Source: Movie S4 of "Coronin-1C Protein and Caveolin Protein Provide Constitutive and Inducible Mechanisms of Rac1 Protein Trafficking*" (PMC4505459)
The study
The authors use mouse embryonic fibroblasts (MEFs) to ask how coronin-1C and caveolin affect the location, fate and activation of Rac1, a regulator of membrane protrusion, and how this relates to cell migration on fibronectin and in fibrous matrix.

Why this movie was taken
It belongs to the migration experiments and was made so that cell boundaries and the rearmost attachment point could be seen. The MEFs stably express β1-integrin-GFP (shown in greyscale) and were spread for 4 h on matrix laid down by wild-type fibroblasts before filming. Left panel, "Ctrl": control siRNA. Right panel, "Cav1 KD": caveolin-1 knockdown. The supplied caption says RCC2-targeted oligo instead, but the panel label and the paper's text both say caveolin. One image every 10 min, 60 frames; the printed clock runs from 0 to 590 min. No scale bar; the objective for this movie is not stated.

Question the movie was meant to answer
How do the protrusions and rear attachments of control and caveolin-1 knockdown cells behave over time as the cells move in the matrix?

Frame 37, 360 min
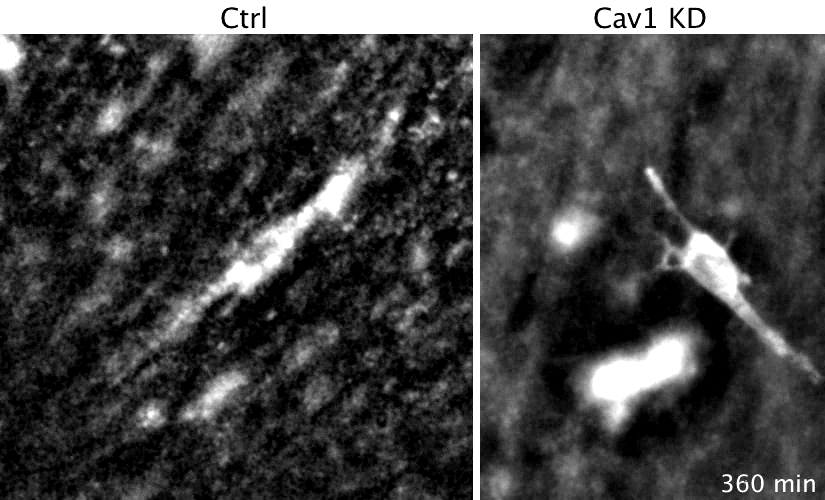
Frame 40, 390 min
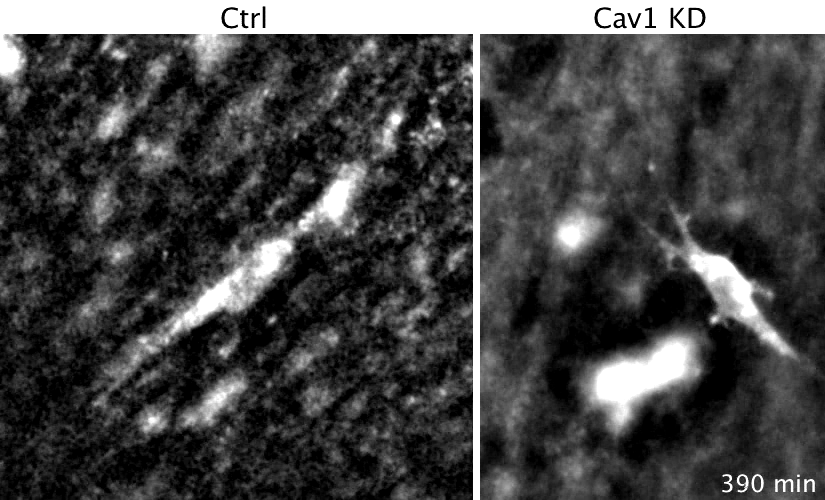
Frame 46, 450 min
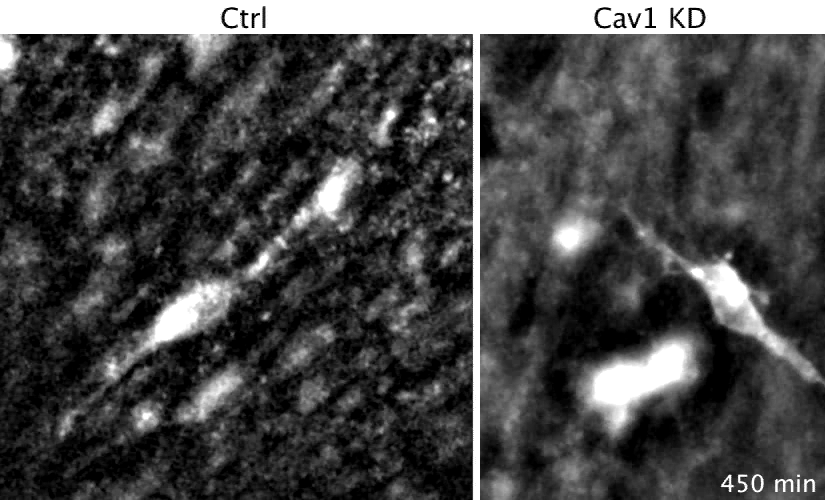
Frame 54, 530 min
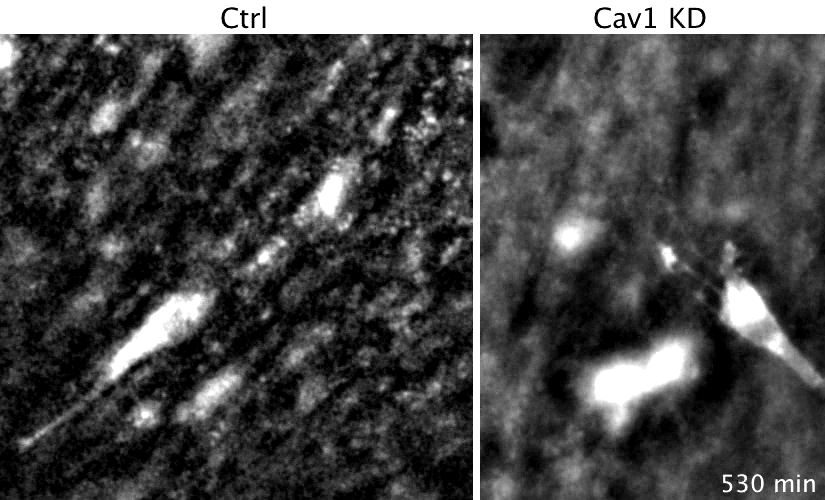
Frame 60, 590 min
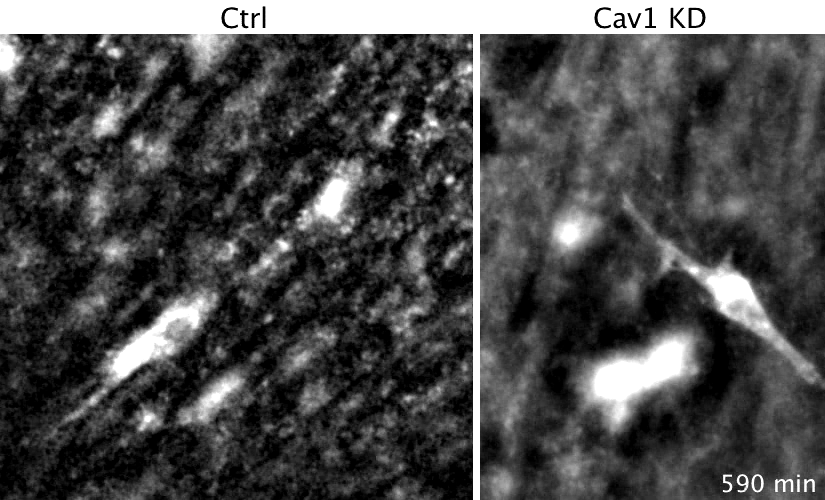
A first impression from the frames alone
Failed rear processes refill along their own remnants and become protrusions again. Frames: the upper arm empties to a thread with a distal dot at 370 min, and a process regrows to that dot by about 420 min. The neighbouring rear process recoils to a knot by 530 min, then the thread thickens, reaches the knot's site by 560 min and passes it by 590 min. Known: retraction fibres keep membrane and integrin, and can guide respreading of rounded cells after mitosis. Inference: the knockdown cell may use its own retraction fibres as a physical memory of past adhesions, so a release is not final. A fibre of the underlying matrix could give the same path.

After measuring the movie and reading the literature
Withdrawn cell arms regrow toward their old tips
In one filmed fibroblast, two of five withdrawn arms that left threads or anchor points grew back along nearly the same lines to their old tips, while three were not reused, and what guided the regrowth was not tested.

The deciding tests are missing. Matrix is not labelled, no thread was cut, frames are 10 min apart, no random-direction null was run, and there is one cell per condition. What guides the regrowth therefore cannot be told from this movie.

What is seen is modest but real. A crawling fibroblast must let go at its rear. In the cell labelled Cav1 KD, 2 of 5 scored remnants of withdrawn arms were reoccupied and 3 were not. The upper arm drops from a ridge contrast of 131 to 26, 26 and 19 at 370-390 min, leaving a faint thread and a stationary dot near its former tip. It refills to 68-112 at 400-420 min, 2-4 px from the thread along most of the shaft and 8 px near the base. It begins as a forked, bowed stub, and it fails again by 440 min. The neighbouring arm recoils by 530 min to a knot, at a small node seen there by eye since about 190 min. It passes the knot by 570 min and is back at its old tip by 580-590 min, 0-5 px from its former path.

Against guidance by the thread: two other recoiled processes left lines that later protrusions ran beside or crossed, and the upper arm's second remnant stayed unused for 150 min. Beyond the knot, contrast before regrowth was 14-21, between the 95th and 99th background percentiles in most frames, so a thread there is neither shown nor excluded. A matrix fibre remains possible, although visible streaks run at another angle.

Nothing ties this to caveolin. By eye, the Ctrl cell thins its lower-left process at 40-140 min and refills along the same line by 180-200 min, while patches at its other end were not re-entered; its kymograph is too poor to confirm this. Fig. 8G, said to derive from this movie, labels the branched cell Ctrl and the linear cell Cav1 KD, the reverse of the movie. I cannot say which is right.

The source paper notes retraction fibres in both conditions and switching between protrusions, but not reuse. The nearest known result is daughter cells respreading along retraction fibres after division; cells also return to their own footprints. What remains new is a small interphase example.

My best reading, about 0.5 and inferred, is ordinary protrusion-retraction cycling on retained anchors.

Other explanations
1. A matrix fibre gives the path and the thread is irrelevant (0.3). For: cell-derived oriented matrix; the Ctrl process is parallel to background streaks; outer arm B path was occupied in frames 1-26. Against, weakly: in the KD panel arms run at 52-64 degrees while streaks are near vertical (93-97 degrees, coherence 0.21-0.41) or without direction (0.05 upper left). Matrix is unlabelled, so one fibre could be missed.
2. Chance among the few rear directions of an elongated cell (0.15). For: 3 of 5 misses; no random-direction null was run. Against: two returns close to old tips.
3. Caveolin-knockdown-specific (0.03). Against: similar event by eye in the Ctrl panel; one cell per condition; Fig. 8G carries the labels the other way round.
4. Drift, focus or splice artefact (0.02). Against: registration, stationary dot and node, no repeated frames in the KD panel.
A continuous process that only thinned, never detaching, is a form of the best explanation.

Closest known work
Nearest: PMC7614879 (opened by passages): retraction fibres persist through mitosis and daughters respread along them into the mother's footprint, called a physical memory. Same: regrowth along own pinned fibres. Left as new: only an interphase example, in matrix, of individual arms, with 3 of 5 remnants not reused.
PMC8257581 (opened): MDCK cells are drawn back to their own footprints, with deposited fibronectin and laminin; whole cells, not arms.
PMC10431708 (opened): fibroblast retraction-fibre tracks with beta5 but not beta1 integrin guide cancer cells; other cells follow detached tracks.
PMC4179493 (opened): same group, RCC2 and Coro1C knockdown shunting, beta1-integrin-GFP, dominance of another protrusion; no thread reuse in the passages read.
PMC6863396 (search opening only, not opened): caveolae in rear retraction; a lead.

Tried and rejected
Tests the claim needs and does not have: labelled matrix, thread removal, faster imaging, a random-direction null, and many cells per condition with rescue. The first three and the last cannot be run on this movie; the random-direction null was not run, and five remnants in one cell would give it little power.
Registration on the bright blobs was dropped because they moved relative to each other by up to 5 px. Automatic hole finding for the ring node hit the edge of its search box, so its fixed position rests on eye. The Ctrl kymograph is not used as proof. Knockdown specificity is unsupported. "Every thread is reused" is refuted by 3 of 5. Late vertical stripes in the arm A kymograph look like fixed background brightening, not an arm. Ten searches found no paper on interphase arms refilling along their own threads, which is weak evidence of absence.

